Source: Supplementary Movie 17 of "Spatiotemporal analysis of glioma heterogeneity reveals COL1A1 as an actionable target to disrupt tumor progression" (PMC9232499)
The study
The authors examine how cells are arranged and move inside high-grade gliomas, using mouse tumor models, human tissue, brain-slice explants and imaging in live mice, and test what the collagen gene Col1a1 does in the tumor cells.

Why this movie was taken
It is the live-animal recording of a Col1a1-knockdown tumor, to compare with recordings of NPA tumors without the knockdown. NPAshCOL1A1 mouse glioma cells (NRAS-G12V, shP53, shAtrx, shCol1a1) were implanted in the cortex and filmed about two weeks later through a cranial window by two-photon microscopy, about 110 µm below the brain surface. Tumor cells express GFP (green). The host mouse carries membrane tdTomato in all its cells, so normal brain tissue is red; the paper identifies tdTomato-positive blood vessels in another imaged tumor. Single panel, one image every 5 min; no clock is printed. Sessions lasted 8–12 h, but the exact span of this 80-frame file is not stated. Scale bar 100 µm.

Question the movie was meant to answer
How are Col1a1-knockdown glioma cells arranged in the living brain, and how, if at all, do they move over time?

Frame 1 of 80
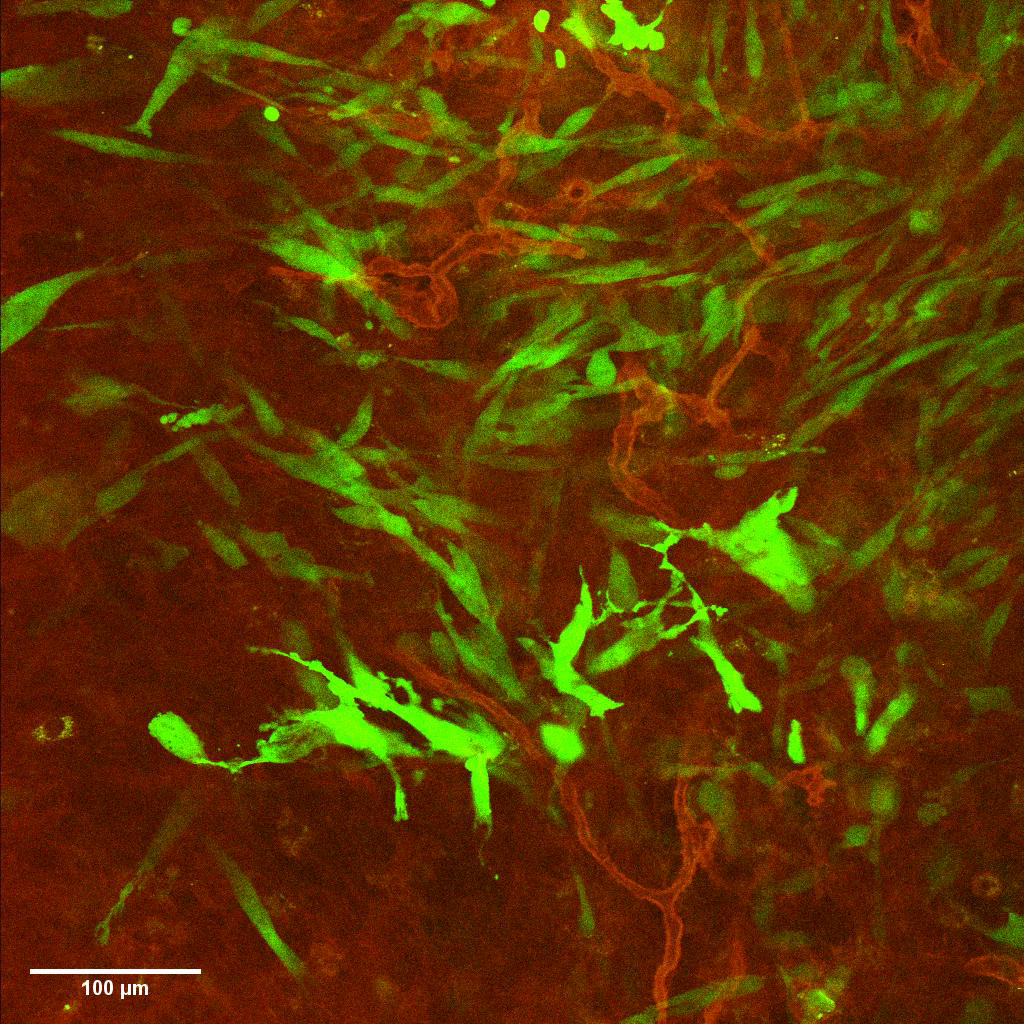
Here a mouse glioma is growing inside living cortex, with GFP-filled tumor cells spread among host tissue whose membranes carry tdTomato. The host contributes a diffuse background, probably mostly neuropil, and branching tubes with paired walls around a darker lumen, which are most likely blood vessels. Glioma cells generally invade by extending a leading process, gripping matrix, vessel walls or neighbouring cells, then pulling the cell body forward. Type I collagen can provide a fibrous track that helps cells line up and move together. Col1a1 knockdown should reduce the tumor cells' own collagen supply, although host cells could still make some, so the experiment asks what arrangement and movement remain.

At this moment the tumor is uneven. Many cells are spindle-shaped, and on the denser side they lie roughly parallel in local groups, so some alignment is present despite the knockdown. Elsewhere the cells are sparser, point in mixed directions and leave wide stretches of host tissue between them. A few very bright cells bear branched, beaded or blunt-ended processes, suggesting probing of the surroundings, though beading can also accompany stress; their brightness probably reflects higher GFP content. Some tumor cells lie against vessels, but contact alone does not show vessel-guided migration. Elongation suggests an axis of travel; only later frames can show whether cells move, and which way.

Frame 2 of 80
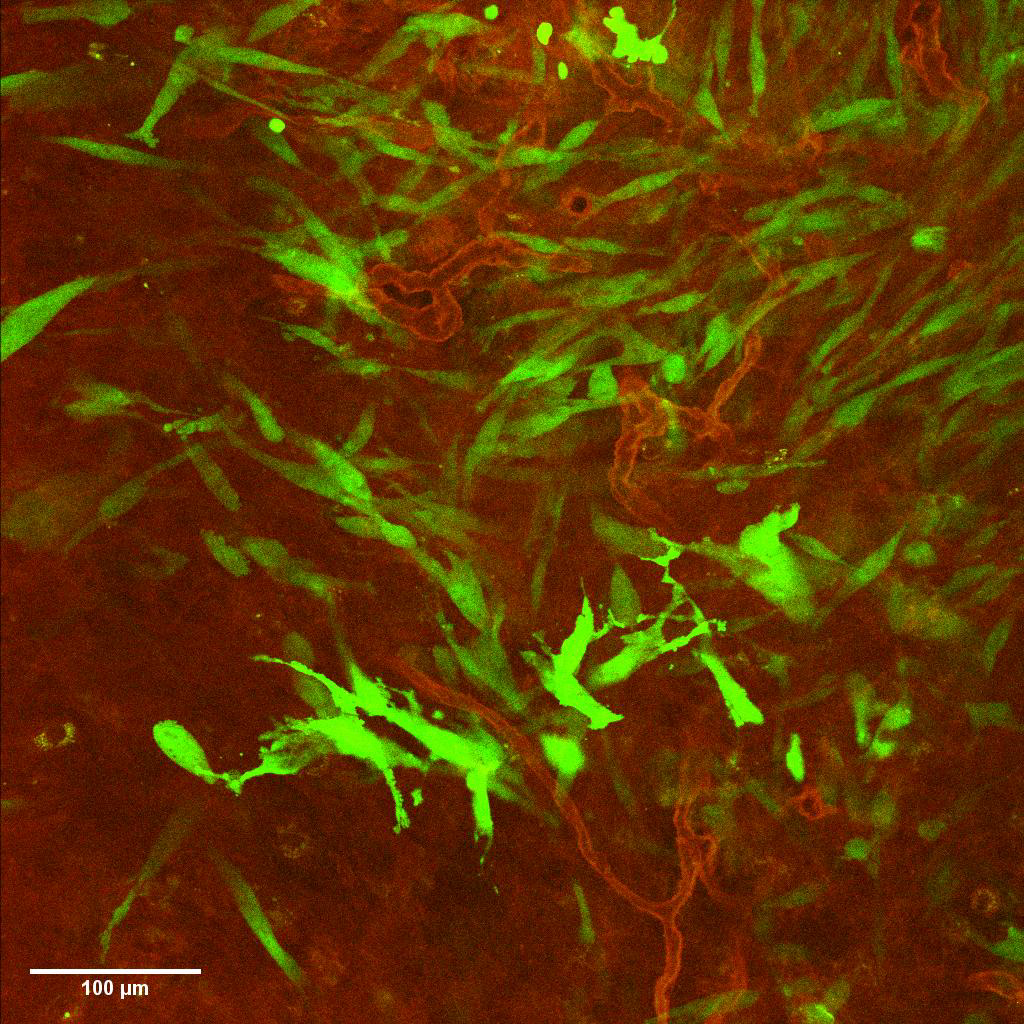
Over these five minutes the tumor keeps the same arrangement, and no glioma cell can be shown to have migrated. Tumor cells and nearby vessels shift by a few micrometres in roughly the same direction, while some vessel segments fade and other lumens open more clearly. A small change in the tissue's position and depth explains this better than cell travel. The rounded tumor cell now visible beside the branching vessel probably came into the imaged plane the same way, though rounding for division cannot be excluded.

The brightest cells keep their branched, knobbed processes, and the links between them look only slightly altered, too little to tell real extension or retraction from the depth change. This is expected: glioma cells in brain tissue typically advance by micrometres to a few tens of micrometres per hour, so one interval allows only a micrometre or two. The locally parallel spindle cells persist, but whether they move along their long axes remains open.

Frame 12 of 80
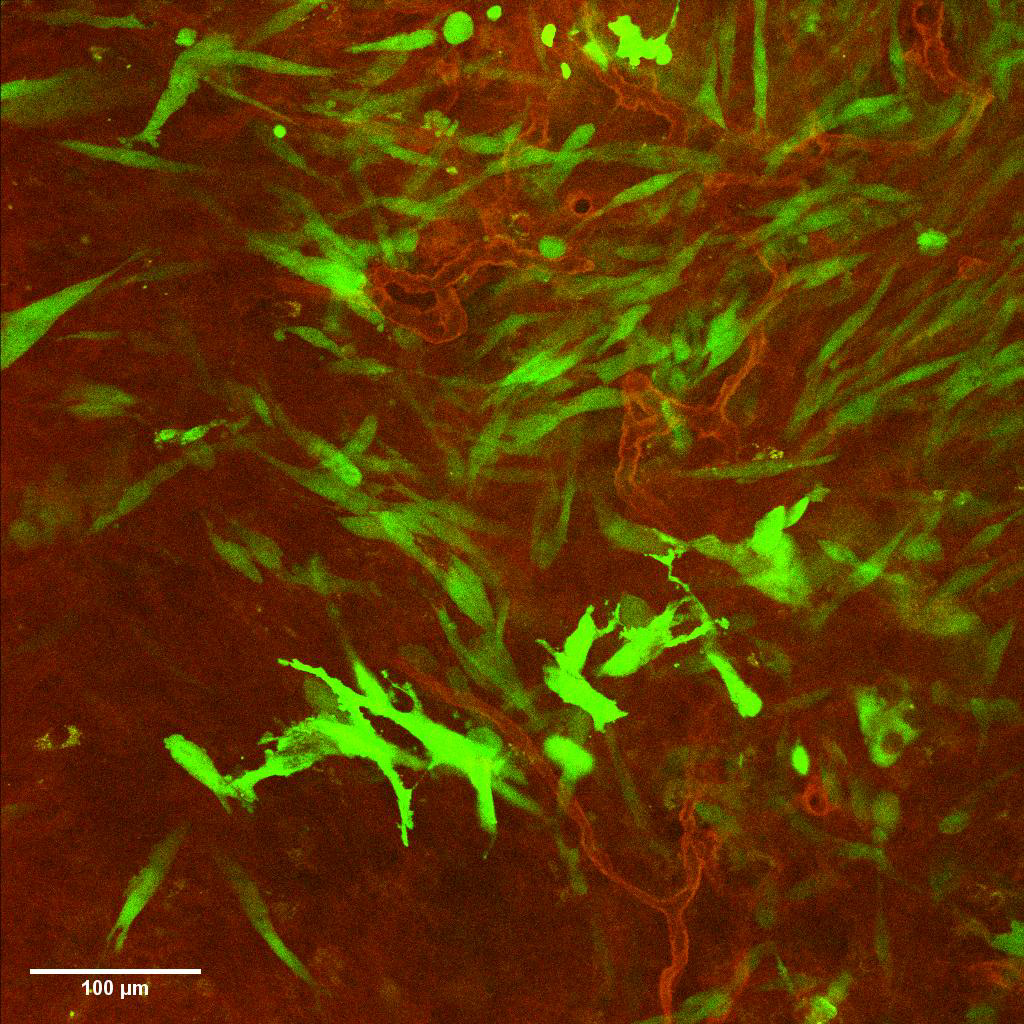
Over these 50 minutes glioma cells change shape and shift individually, while the main vessel fork hardly moves, so tissue drift no longer explains everything. The slender spindle cell above the brightest cluster draws the end nearest that cluster up by roughly 20 µm toward the denser side and becomes shorter and broader, which suggests rear retraction during migration, though tilting out of the imaged plane could add to it. A leaf-shaped neighbour nearer the cluster becomes compact. At the sparse margin, one cell's body brightens closer to its forked tip, perhaps as it follows its leading process.

The tumor is also proliferating. Two rounded cells flank the branching vessel: one parts into two bodies within about 10 minutes, and its daughters soon flatten among their neighbours; the other becomes two stacked round bodies within about 15 minutes. Both were therefore probably in mitosis already, however the second came into the imaged plane. A third cell, beside another vessel, shortens from a spindle into a ball late in the interval, as expected on mitotic entry.

The brightest cells remodel their tips but stay anchored. Local alignment persists without an obvious shared advance, so movement here looks individual so far.

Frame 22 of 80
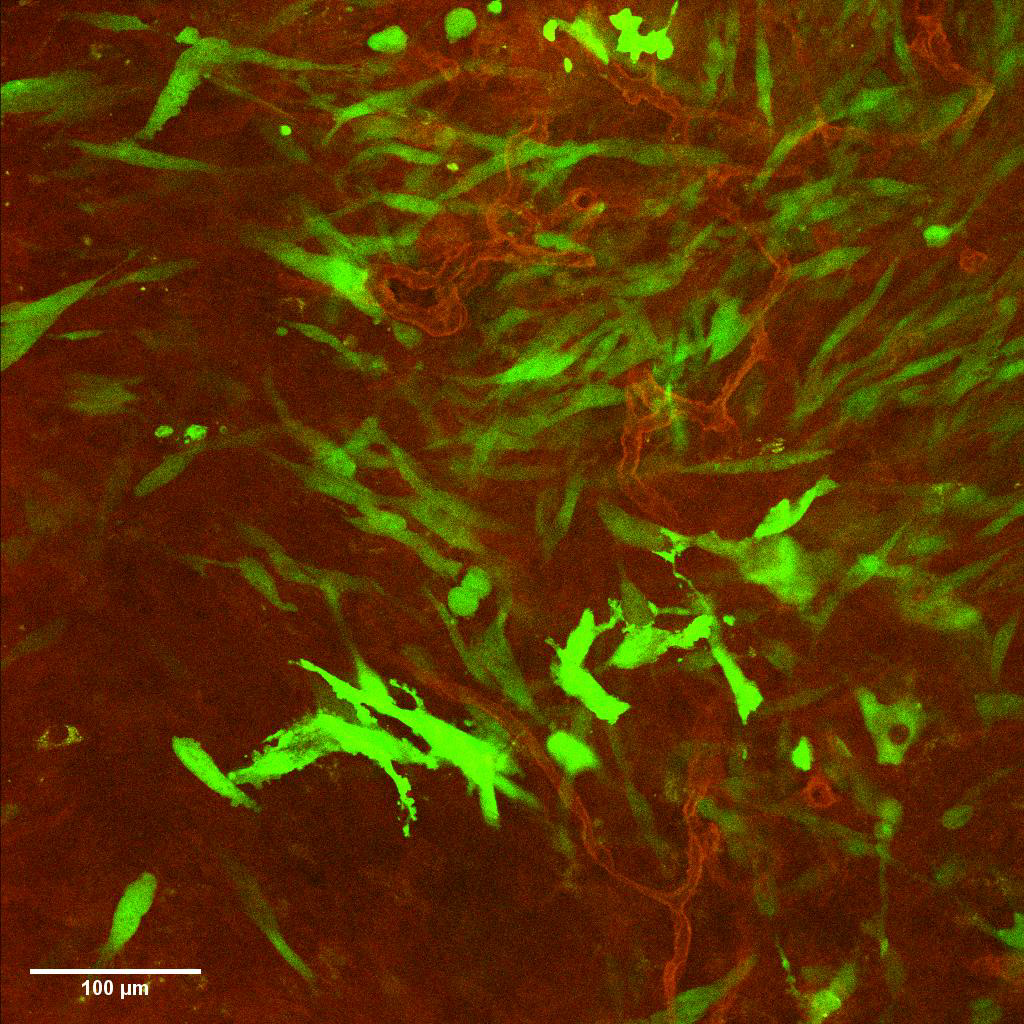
The tumor is still proliferating: a glioma cell between the aligned spindles and the brightest cluster rounds up, cleaves into two lobes within about 25 minutes, and keeps two rounded bodies for the next 25. Such mitotic rounding involves loosening adhesions and stiffening the actomyosin cortex, which makes room for the spindle in crowded tissue. The cell that had rounded beside a vessel also divides, becoming two-lobed about 15 minutes into this interval; within another 15 minutes or so its daughters are already stretching out along a shared axis.

Other cells appear to move, but not together. At the sparse margin, the cell with the forked tip withdraws its rear by about 25–30 µm toward that tip and becomes teardrop-shaped, as expected if contraction pulls the rear after the leading end, though early rounding could look similar. A spindle farther up that margin withdraws its outer end toward the denser side instead. The brightest cells stay anchored while remodelling their processes, and local alignment persists, so motility remains individual and mixed in direction.

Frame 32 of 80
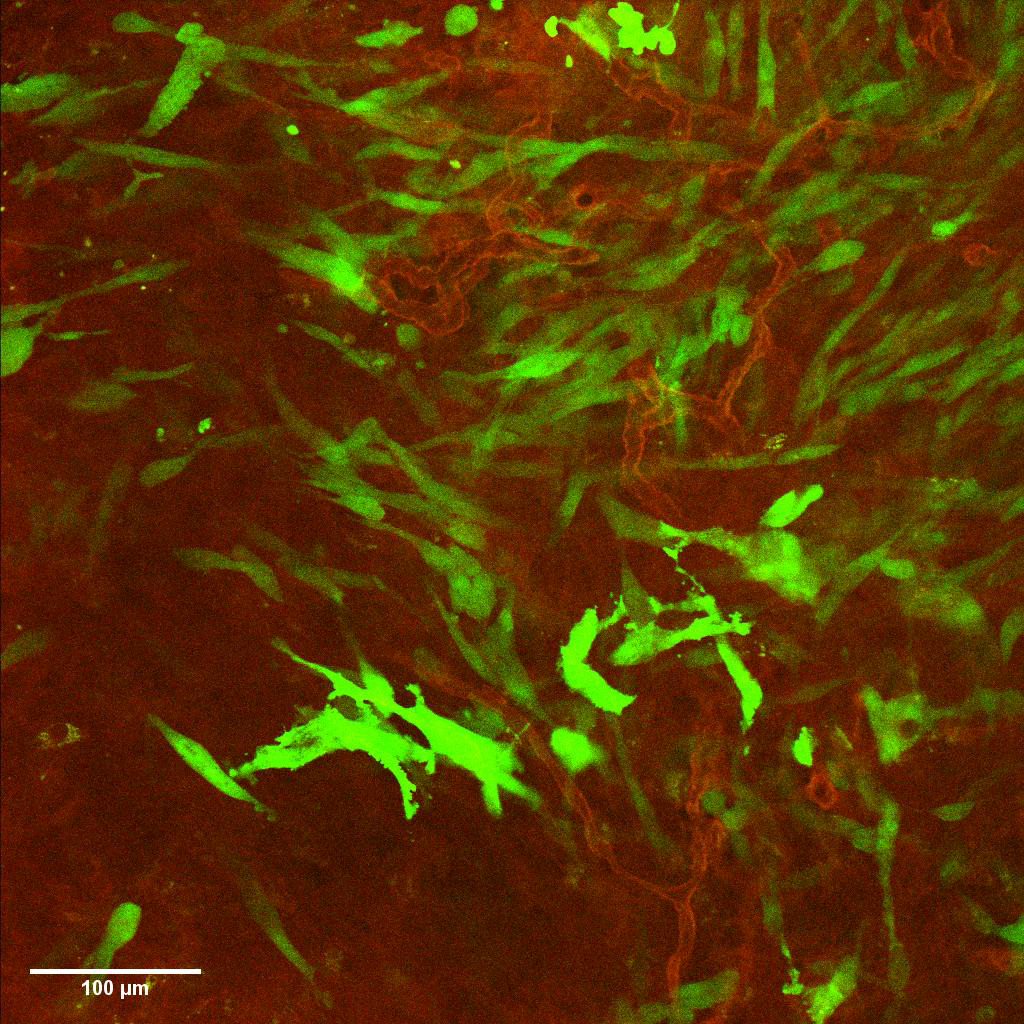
The division described last time is finishing: the two daughters between the aligned spindles and the brightest cluster lose their separate round outlines within about 25–30 minutes, then dim and flatten into a broader patch that is still notched between two lobes. They are probably softening their cortex and re-adhering, as cells do on leaving mitosis. A clearer division runs its course at the far edge of the dense side: a cell rounds to about 19 µm across, splits into two bodies roughly 30 minutes into the interval, and within another 15 minutes its daughters have already flattened end to end. Beside the vessel in the denser region, another cell turns two-lobed, possibly a further division.

At the sparse margin, the teardrop cell's rear moves another 20 µm or so toward its tip, away from the dense side. Because it keeps travelling without becoming a sphere, migration now fits better than early mitotic rounding. The spindle beside the cluster instead lengthens at both ends, with little net travel, suggesting that it is probing. The brightest cells stay anchored; one beaded process thickens into a smoother arm, so its beading was not progressive fragmentation. The aligned groups persist without advancing together.

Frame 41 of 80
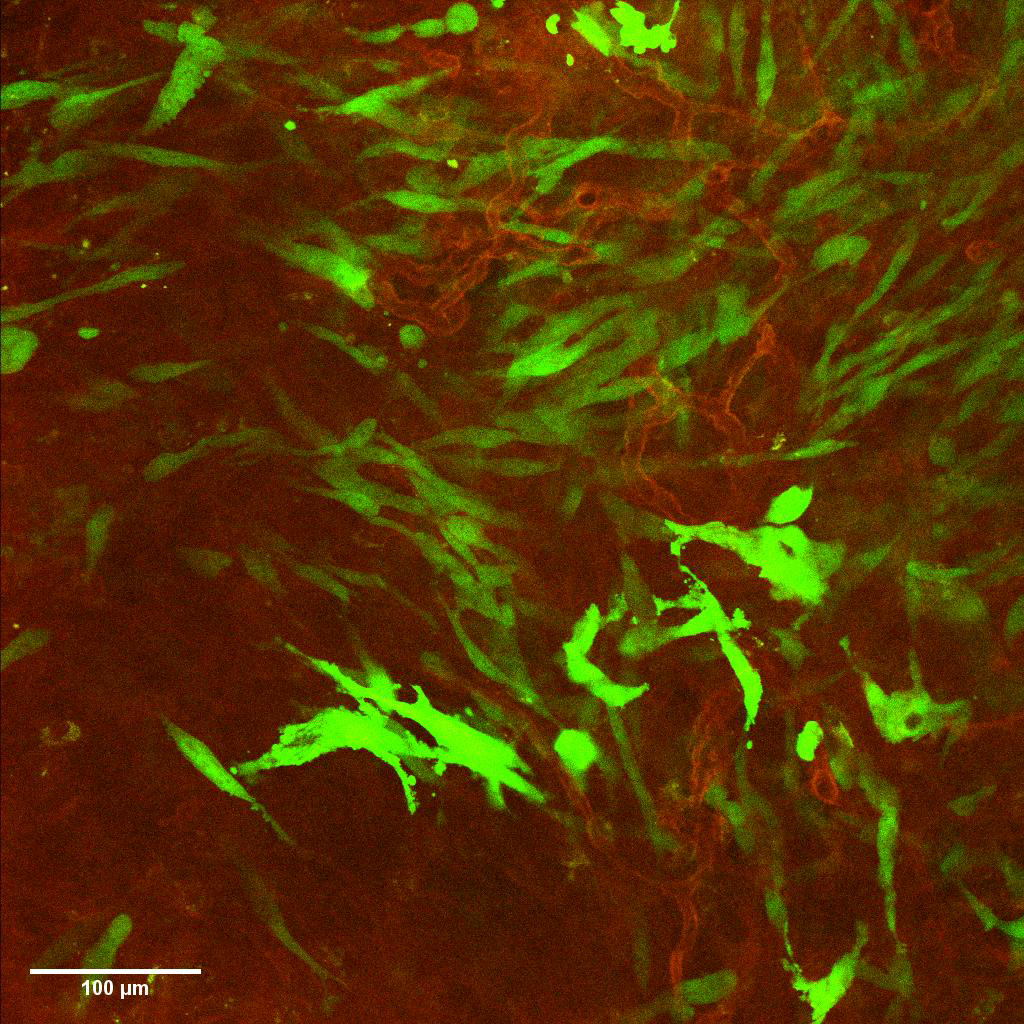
The tumor cells continue to divide and probe individually rather than advance together. The two-lobed cell beside the vessel has merged into a broad patch, as expected if its daughters are re-spreading. Farther into the dense side, an oval cell rounds up and about ten minutes ago showed two adjoining lobes; it is probably another division, though its outline is again continuous.

The spindle beside the brightest cluster now looks more polarized. Its outer process extends about 20 µm farther from the dense side while its rear withdraws by less than 10 µm, so the probing I described may be becoming slow travel. The teardrop cell's rear follows its tip by only several micrometres, suggesting slower movement.

The crescent-shaped bright cell pushes out a pointed tip without leaving its place. Other bright cells gain sharper arms and dark openings, but the neighbouring vessel fork fades at the same time, so a depth change probably contributes. The aligned groups keep their arrangement.

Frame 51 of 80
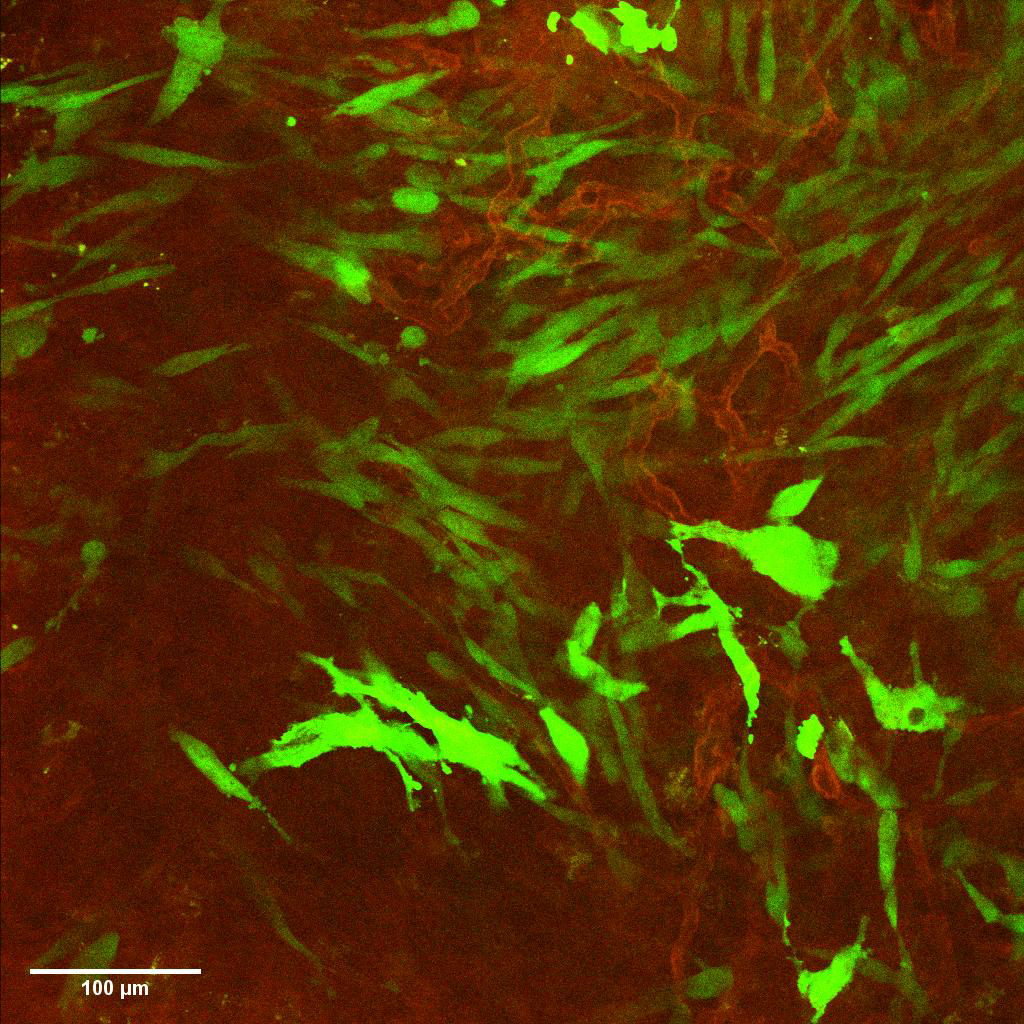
Individual glioma cells are repolarizing and travelling along their own axes while the aligned groups stay in place. The compact bright cell at the end of the brightest cluster sends out a pointed process within about 15 minutes, then lengthens into a spindle. It lengthens at its other end too, so it is probably re-adhering and polarizing after its earlier compaction, without clear travel yet.

The clearest migration is by an isolated spindle in the sparse region: both ends and its body shift by about 12–23 µm toward the denser side. A second traveller, farther out in the sparse area, heads the opposite way: it rounds its body, which moves about 15 µm, while a thin beaded process grows more than 30 µm ahead of it. Beading can accompany stress, but a process that lengthens in front of an advancing body is more probably a leading process. By contrast, the spindle beside the cluster draws its rear inward and its body shifts outward by about 10 µm with no further advance of its outer tip, which suits a body catching up with its leading process.

An elongated cell near the vessels shortens into a bright oval, possibly entering mitosis, but has not divided.

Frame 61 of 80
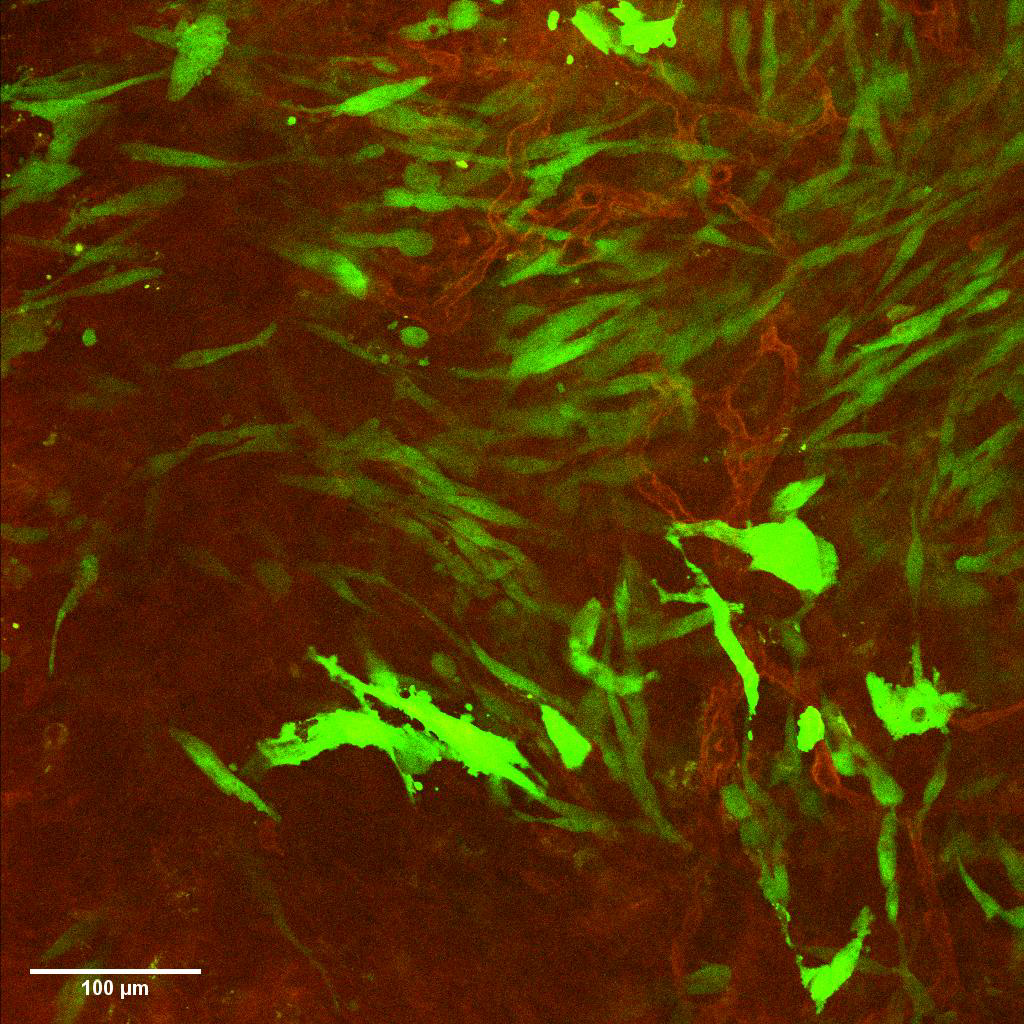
The tumor is still proliferating: the oval cell near the vessels that I suspected of entering mitosis splits into two adjoining round bodies about 35 minutes into this interval, then flattens into an elongated, lobed patch within another 15. Its daughters are probably already re-adhering. The sparse-area traveller with the beaded process keeps polarizing: its body narrows, its rear advances by about 10 µm, and the process grows another 25 µm or so and becomes smooth, so progressive fragmentation looks unlikely.

The isolated spindle keeps moving toward the denser side, its front gaining about 20 µm and its rear about 12 µm, which strengthens the case for persistent single-cell migration. Beside the cluster, by contrast, the other spindle loses about 15–20 µm of its outer process as its body thickens, so its outward travel is not sustained. The bright cell with the dark opening steadily withdraws a long arm by roughly 25 µm without moving its body, as expected for an unproductive probe. The aligned groups remain in place.

